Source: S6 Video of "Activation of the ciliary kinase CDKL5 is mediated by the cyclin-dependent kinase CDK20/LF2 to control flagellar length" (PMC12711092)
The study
The authors examine how the protein kinase CDKL5 is regulated and what it does in cilia and flagella, using the green alga Chlamydomonas reinhardtii and mouse cells. A Chlamydomonas cell has a cell body and two flagella, with which it swims.

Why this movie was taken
It is one of several high-speed clips made to show flagellar waveform in wild-type cells, lf5 mutant cells, and lf5 cells given back CDKL5-GFP. This clip shows an lf5 cell; the lf5-2 allele is a deletion that removes the kinase-domain part of the CDKL5 gene (and two neighbouring genes) and is thought to be null. Single panel, grey-scale transmitted light with no fluorescent marker; the methods say waveform was filmed by DIC microscopy at 1,000 frames per second. The file has 124 frames; whether each one is a consecutive 1 ms camera frame is not stated. No clock or scale bar is printed, and the pixel size of this clip is not given.

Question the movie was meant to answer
How do the two flagella of a swimming lf5 cell move through the beat cycle, in shape and in timing relative to each other?

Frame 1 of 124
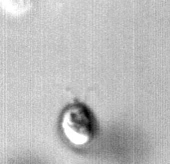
An lf5 *Chlamydomonas* cell lies with its two flagella ahead of it, driven by a body packed with chloroplast and other organelles. Its oval body ends in a small dark projection, probably the apical papilla and flagellar bases, which marks the anterior pole. In *Chlamydomonas* generally, each flagellum has a 9+2 axoneme whose dyneins slide neighbouring microtubule doublets; restraint and regulation of that sliding turn it into travelling bends. Wild-type cells usually swim a breaststroke at roughly 50 to 60 beats per second: both flagella sweep back from the front in a power stroke, then fold and return close to the body. CDKL5 is not a motor. Earlier work found that its loss makes flagella abnormally long (PMC9733891), so the clip asks whether a cell lacking the kinase still bends and coordinates them normally.

Here the flagella appear only as faint traces, with short darker stretches on either side in front of the apex and a weak arc near one of them. Parts of both flagella therefore lie forward of the body at similar distances. A single frame cannot show whether their phases match, because a flagellum still recovering and one about to start its power stroke can both reach forward. Neither can be followed from base to tip, partly because thin flagella give little contrast or leave focus, so length, stroke direction and synchrony remain open.

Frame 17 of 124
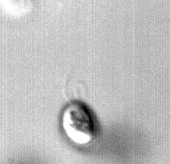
The lf5 cell makes a one-sided stroke, then recovers both flagella together. One flagellum sweeps out sideways and back along the body during frames 2–6. Its partner on the other side does not sweep with it: it shows only as a compact spot beside the apex, probably a flagellum still folded in recovery and seen partly end-on. The body edges forward by about a tenth of its length and its front turns roughly 10 degrees toward the idle side, as thrust from one side should do. From about frame 10 bends rise in front of the apex and grow into tall loops as both flagella unfold forward, and the body slips back most of the distance it had gained. At this scale viscosity stops a cell from coasting, so thrust and recovery drag show directly as advance and retreat. Recovery probably reflects dynein-driven bends spreading from base to tip.

Both flagella now extend forward, the idle one as an outward-bowed arc and the other, which has just stroked, as a tighter hook. They have therefore come close in phase after starting apart, although the unequal shapes could partly come from viewing angle. If frames are 1 ms apart, roughly 16 ms have passed, compatible with a near-wild-type rate for the flagellum that stroked. The dark apical projection has gone, so it was probably flagellar bases rather than a fixed papilla.

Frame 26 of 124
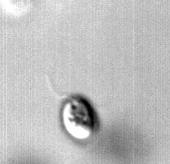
The lf5 cell turns from recovery into its next power stroke, and both flagella swing away from the front within the same few frames. The better-seen one opens from its forward arc into an L: its base now leaves the apex almost sideways while its outer part still points obliquely forward. Probably dynein sliding near the base drives the reversal, with viscous drag and the axoneme's elasticity leaving the distal part behind. Its partner unrolls from the hook, its outer part first pointing outward, then shows only as a faint streak dropping toward the opposite flank, and is lost by now. That opposed sweep supports a breaststroke with nearly matched timing, though a small phase lag cannot be excluded.

The body hardly moves while the flagella open, then advances by roughly an eighth of its length as they sweep sideways, so thrust comes with the broadside sweep. Losing CDKL5 has therefore not abolished bend reversal or forward thrust. The traceable flagellum is shorter than the body, but its tip may be out of focus, so its length remains unsettled.

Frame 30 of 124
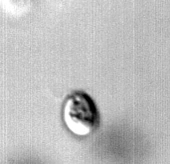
The lf5 cell is in the middle of its power stroke, and the visible flagellum is pushing water backward broadside. Its outer part swings outward and back frame by frame, opening the L from frame 26 into a shallower arc, while the body advances steadily by roughly a twelfth of its length. Drag on a slender flagellum is nearly twice as high moving sideways as lengthwise, so this sweep yields net thrust. Probably dynein-driven sliding keeps the proximal part turning backward while the distal part catches up.

The partner seems to be a few frames ahead. Its faint trace already slants back along the opposite flank at frames 26–27 and then cannot be followed. The front turns only slightly, by a few degrees toward the partner. A single flagellum pulling throughout should rotate the cell more, so the partner probably shares the early part of the stroke and finishes first. The strokes therefore overlap without being exactly matched.

The traced flagellum fades almost completely by now, probably because it changes orientation or leaves focus, so its shorter trace is no evidence of shortening.

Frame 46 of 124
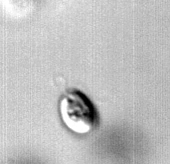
The lf5 cell loses its overlapping breaststroke: one flagellum starts its next power stroke while the other is still recovering. The partner's recovery bend rises beside the apex first, near frames 31–32, and the other flagellum's about 3 frames later. The partner then unfolds, extends obliquely by about frame 39 and sweeps sideways and back, fading by now. The flagellum that formed the L makes a narrow hairpin and remains a rounded loop ahead of the apex, probably because its bend has not yet travelled out to the tip.

The front first turns roughly 15 degrees toward the partner, until about frame 36, as expected if the other flagellum was the last to stop pushing. It then swings back by roughly 30 degrees toward this lagging flagellum, mostly while the partner sweeps. Thrust on only one side would produce that torque, so a real phase difference is more likely than a viewing effect.

The partner's strokes near frames 3, 23 and 42 recur every 18 to 20 frames, or 50 to 55 per second if frames are 1 ms apart, and the first and third are made alone. Wild-type cells also show brief phase slips (PMC3973360), so this one cannot be attributed to CDKL5 loss.

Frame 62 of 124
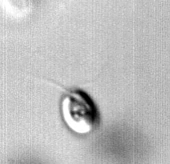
The lf5 cell regains an overlapping breaststroke. The lagging flagellum holds its loop until about frame 51, then unfolds, straightens obliquely forward and sweeps outward. Meanwhile its partner, already recovering by frames 47–48, raises a loop beside it and reaches forward by frame 57. By now both flagella extend to opposite sides, the partner as a faint trace. Measured from the body's long axis, the partner's inner shaft has already passed sideways while the laggard is only about halfway there, so the partner leads.

The laggard's power strokes near frames 26 and 59 are separated by about twice the partner's usual interval, so the partner gained one whole beat. It also stroked alone near frame 3, so this may be a repeating pattern, although one full interval cannot separate that from an isolated phase slip. In wild-type cells, a mechanical connection between the flagella supports synchrony (PMC11098555); its role here is inferred.

The body slips back during the shared recovery, regains that distance as the flagella sweep, and turns roughly 10 degrees away from the former laggard, as that flagellum's thrust would produce. That flagellum is now traceable for nearly a body length, a minimum because its tip fades, so abnormal elongation remains unproven.

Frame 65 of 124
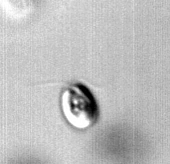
The lf5 cell is mid-power stroke, now with both flagella visibly pushing water back at the same time. The former laggard swings through roughly 25 degrees, from obliquely forward to slightly behind sideways, and stays almost straight. The partner's faint trace moves back by a similar or slightly larger angle on the opposite flank, curving rearward by now. The near-straight shape suggests that the shaft turns mainly about a bend near its base, where dynein-driven sliding probably concentrates the curvature.

The body advances about a tenth of its length with little turning, as expected when thrust from the two sides is nearly balanced. This directly supports the return of paired strokes, and shows that a cell lacking CDKL5 can still make them.

Measured against the body's long axis, the partner's visible segment still lies farther back. The pairing is therefore close but not exact, and the partner should be the first to reach the end of its stroke.

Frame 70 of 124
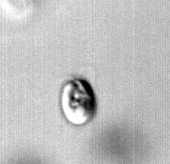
The lf5 cell's partner flagellum finishes the paired power stroke and starts recovery while the former laggard is still pushing. The partner is still trailing along its flank when, by about frame 67, a bend forms beside the apex; by now this has risen into a rounded loop ahead of the body. Probably the dyneins driving the opposite bend have taken over near its base, and that bend is travelling outward while the distal part is still trailing. The former laggard keeps sweeping, its trace slanting farther back along its own flank through frames 67–69 and then fading, with no recovery bend yet visible.

The body advances about a tenth of its length, mostly early on, then slows as thrust wanes. Its front also turns about 12 degrees toward the partner, as expected if the former laggard goes on pushing alone, though slight rolling could contribute. The partner therefore clearly leads at the switch from power stroke to recovery. Its recovery recurs roughly 18–20 frames after the previous one, so its rhythm is steady.

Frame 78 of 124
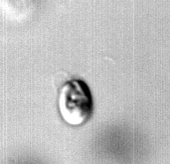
The lf5 cell falls out of step again: the partner flagellum nearly completes its recovery before the former laggard starts. The partner's loop rises ahead of the apex, then its crest moves from roughly a third to about three-quarters of a body length away, leaving only an arc at full reach. This outward shift supports the earlier inference that recovery bends travel from base toward tip, so propagation persists without CDKL5.

The former laggard trails close along its flank and shows no bend until about frame 76; by frames 77–78 a loop stands beside the apex and curves back along the flank, as the partner's did around frame 70. Counted from each flagellum's first visible bend, the lag is about 9 frames, close to half a beat of the faster flagellum.

The body slips slightly back and sideways. Its front turns a further 10 degrees or so toward the partner up to about frame 75, then begins to swing back. Drag from one recovering flagellum, perhaps with residual thrust from the other, would explain the first turn. Whether another full beat will be slipped is still open.

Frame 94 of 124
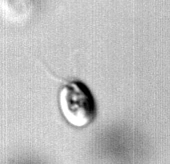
The lf5 cell lets one flagellum beat twice while the other beats once. By frame 79 the partner starts its power stroke, sweeping sideways and back until about frame 84; by frames 85–86 a new recovery loop rises beside the apex. Meanwhile the former laggard is still recovering: its loop lengthens slowly, unrolls toward the tip around frames 89–91, and by now the shaft reaches obliquely forward, starting its power stroke as the partner's loop extends. The laggard's recovery thus takes about 18 frames, against about 12 for the partner's recovery that began near frame 67.

The front turns roughly 20 degrees toward the laggard during the partner's one-sided stroke, with little advance, then partly turns back. The asymmetry is therefore mechanical, not just a focus effect.

The laggard's strokes near 26, 59 and 94 are about 33–35 frames apart, against the partner's 18–20, and the partner has stroked alone near frames 3, 42 and 81. The cell seems to repeat a two-to-one rhythm, probably through the laggard's prolonged recovery, which makes isolated phase slips less likely. One cell cannot tie that to CDKL5 loss.

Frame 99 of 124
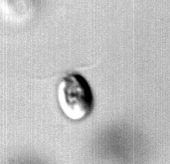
The lf5 cell brings its flagella back together in one power stroke, as it did around frames 62–65. The former laggard starts first, swinging from obliquely forward to almost straight sideways while its outer part bows forward, as drag on a flexible shaft would produce. The partner is still unrolling its recovery hook at frames 95–96, reaches obliquely forward at 97, then sweeps quickly to nearly sideways, closing a gap of about 2–3 frames.

The body barely moves at first, then accelerates as both shafts turn broadside, advancing about a seventh of its length. Its front turns only a few degrees toward the partner, as the former laggard's head start should cause.

This paired stroke comes about 35 frames after the previous one, while the partner's own strokes are about 18 frames apart. That strengthens the two-to-one reading: the flagella realign every second partner beat. Basal-body fibres or hydrodynamic coupling might help, but neither is tested here. CDKL5 loss has evidently not prevented rapid, thrust-producing paired strokes.

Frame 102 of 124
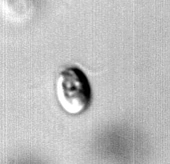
The lf5 cell carries its paired power stroke through its later part, with both flagella still turning backward. The partner's inner shaft swings from nearly sideways to slant back past the shoulder of the body, while its outer part trails and still points outward and slightly forward, so a forward-facing hollow deepens along the shaft. Dynein-driven sliding near the base probably drives this swing, with drag and axonemal elasticity holding the outer part back. The former laggard, on the opposite flank, shows as a fainter and straighter trace that drops slightly behind sideways by frames 100–101, then fades as it probably leaves focus. Although it started first, the partner's shaft is now the farther back of the two.

The body advances about an eighth of its length with little turning, so both flagella are probably still pushing and thrust stays nearly balanced. The advance is slightly slower by the last frame, perhaps because the partner's inner shaft now lies closer to lengthwise. Neither flagellum shows a clear recovery loop yet; whether the partner recovers first, as around frame 70, will test the two-to-one rhythm.

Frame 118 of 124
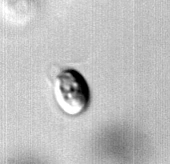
The lf5 cell splits its paired beat again: the partner completes recovery and begins a new power stroke before the former laggard clearly starts back. The partner folds beside the apex by frames 104–105; its loop crest moves from about a fifth to over half a body length ahead by 113, then it unrolls forward and now sweeps nearly sideways. The former laggard swings in and trails close along its flank from about frame 104, hardly moving until a bend appears beside the apex near 115, a lag of roughly 10 frames.

The body slips back about a tenth of its length during the single recovery, and its front turns about 10 degrees toward the partner. It then turns roughly 15 degrees back toward the late flagellum, as one-sided thrust should do.

This repeats the sequence of frames 67–83 about 37 frames later, with the same flagellum recovering first, so the two-to-one rhythm persists. The late flagellum's delay falls at the end of its power stroke, where it rests along the flank, as well as in its slow recovery, perhaps because switching at its base is delayed.

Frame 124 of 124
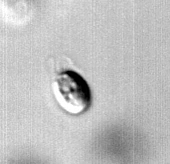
The lf5 cell again starts a second beat in one flagellum while the other is still in its first recovery. The early flagellum finishes its power stroke in about three frames, swinging from nearly sideways back along its flank by frame 121. A new recovery bend then rises at its base at 122–123 and forms a rounded loop ahead of the apex by now. The late flagellum's narrow loop only creeps forward beside it, so the two loops look matched although one flagellum is a beat ahead. The front turns roughly 10 degrees toward the late side with almost no advance, as one-sided thrust predicts.

This repeats frames 81–86 about 37 frames later. The faster flagellum's recovery bends first appear near frames 67, 85, 104 and 122, about 18 frames apart; the slower one's appear near 76 and 115, about 39 apart. The same flagellum has been the faster one throughout. Unequal flagellar length or internal state might cause this, but neither was measurable. The clip ends before the next expected realignment; without CDKL5, bending and thrust persist, but this cell's timing is unequal.

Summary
An lf5 *Chlamydomonas* cell swims by bending two flagella at its front. In general, axonemal dyneins slide microtubule doublets, and restraint turns sliding into bends. Here each power stroke sweeps a flagellum back broadside and, when both sweep, pushes the body forward. A recovery bend then rises near the base, moves outward and unrolls while the body slips back. Net advance is about 0.7 body length in 124 frames, or 123 ms if frames are 1 ms apart.

The power strokes overlap around frames 22–30, 59–65 and 96–102 (about 21–29, 58–64 and 95–101 ms). Between these strokes one flagellum makes an extra stroke alone, near frames 3, 42, 81 and 118, while the other lags. The faster flagellum strokes about every 18–20 frames and starts recovery near frames 67, 85, 104 and 122; the slower starts near 76 and 115. This fits a two-to-one rhythm, with the slower flagellum delayed late in its power stroke and in recovery. One-sided strokes turn the front toward the late flagellum; paired strokes mainly advance the body.

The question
The movie answers this partly. In shape, both flagella make breaststroke-like strokes: a near-straight or drag-curved sweep (frames 62–65, 99–102), then a recovery loop moving away from the base (70–78, 105–113). In timing, they overlap about every 35 frames, but one beats about twice per beat of the other; frames 78–94 and 113–124 show the mismatch best. Even in overlapping strokes the match is loose, and after the strokes at 59–65 and 96–102 the faster flagellum recovers about 9–10 frames earlier. Full length, fine curvature and out-of-plane motion remain unmeasured, and absolute rates depend on frame spacing.

The companion clips give context. The wild-type cell and the rescued cell each pair their flagella on every beat in which both can be traced, about 21–23 frames apart. In two other lf5 clips the flagella are clearly out of phase for much of the time, though not in the same two-to-one pattern. That makes a link with the lf5 genotype plausible, but these are single short clips, wild-type cells also slip (PMC3973360), and the allele also removes two neighbouring genes.

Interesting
1. The flagella may lock at two-to-one rather than drift. Three paired strokes about 35 frames apart, with a lone stroke between each, make this moderately likely, but the record is short. In wild-type cells with one flagellum removed, the flagellum farther from the eyespot (*trans*) beats faster than the *cis* (PMC3973360), so the faster one here might be *trans*; the eyespot cannot be identified in this clip. Long recordings of many wild-type, lf5 and rescued cells, with phase tracked for each flagellum and the eyespot marking which is which, would test it.

2. The slower flagellum seems to wait along the flank and then unroll slowly, so base switching and bend propagation may both be delayed. Its recovery takes roughly 18–22 frames, against 8–13 for the faster one, and near the end its trace stays along the flank for about 10 frames (104–114). Unequal length, load or dynein regulation could cause this. I am fairly sure of the slow loop, moderately of the wait, because it is clearly seen in only one cycle. Curvature tracking, length measurements on the same cells, and reactivated isolated axonemes could separate these causes.

3. One-sided strokes turn the front by roughly 10–30 degrees, partly reversed later, so unequal timing may cost forward progress. The link is fairly secure for this cell; the cost is a guess. Three-dimensional tracking with a hydrodynamic model, comparing synchronous and asynchronous periods, would measure it.

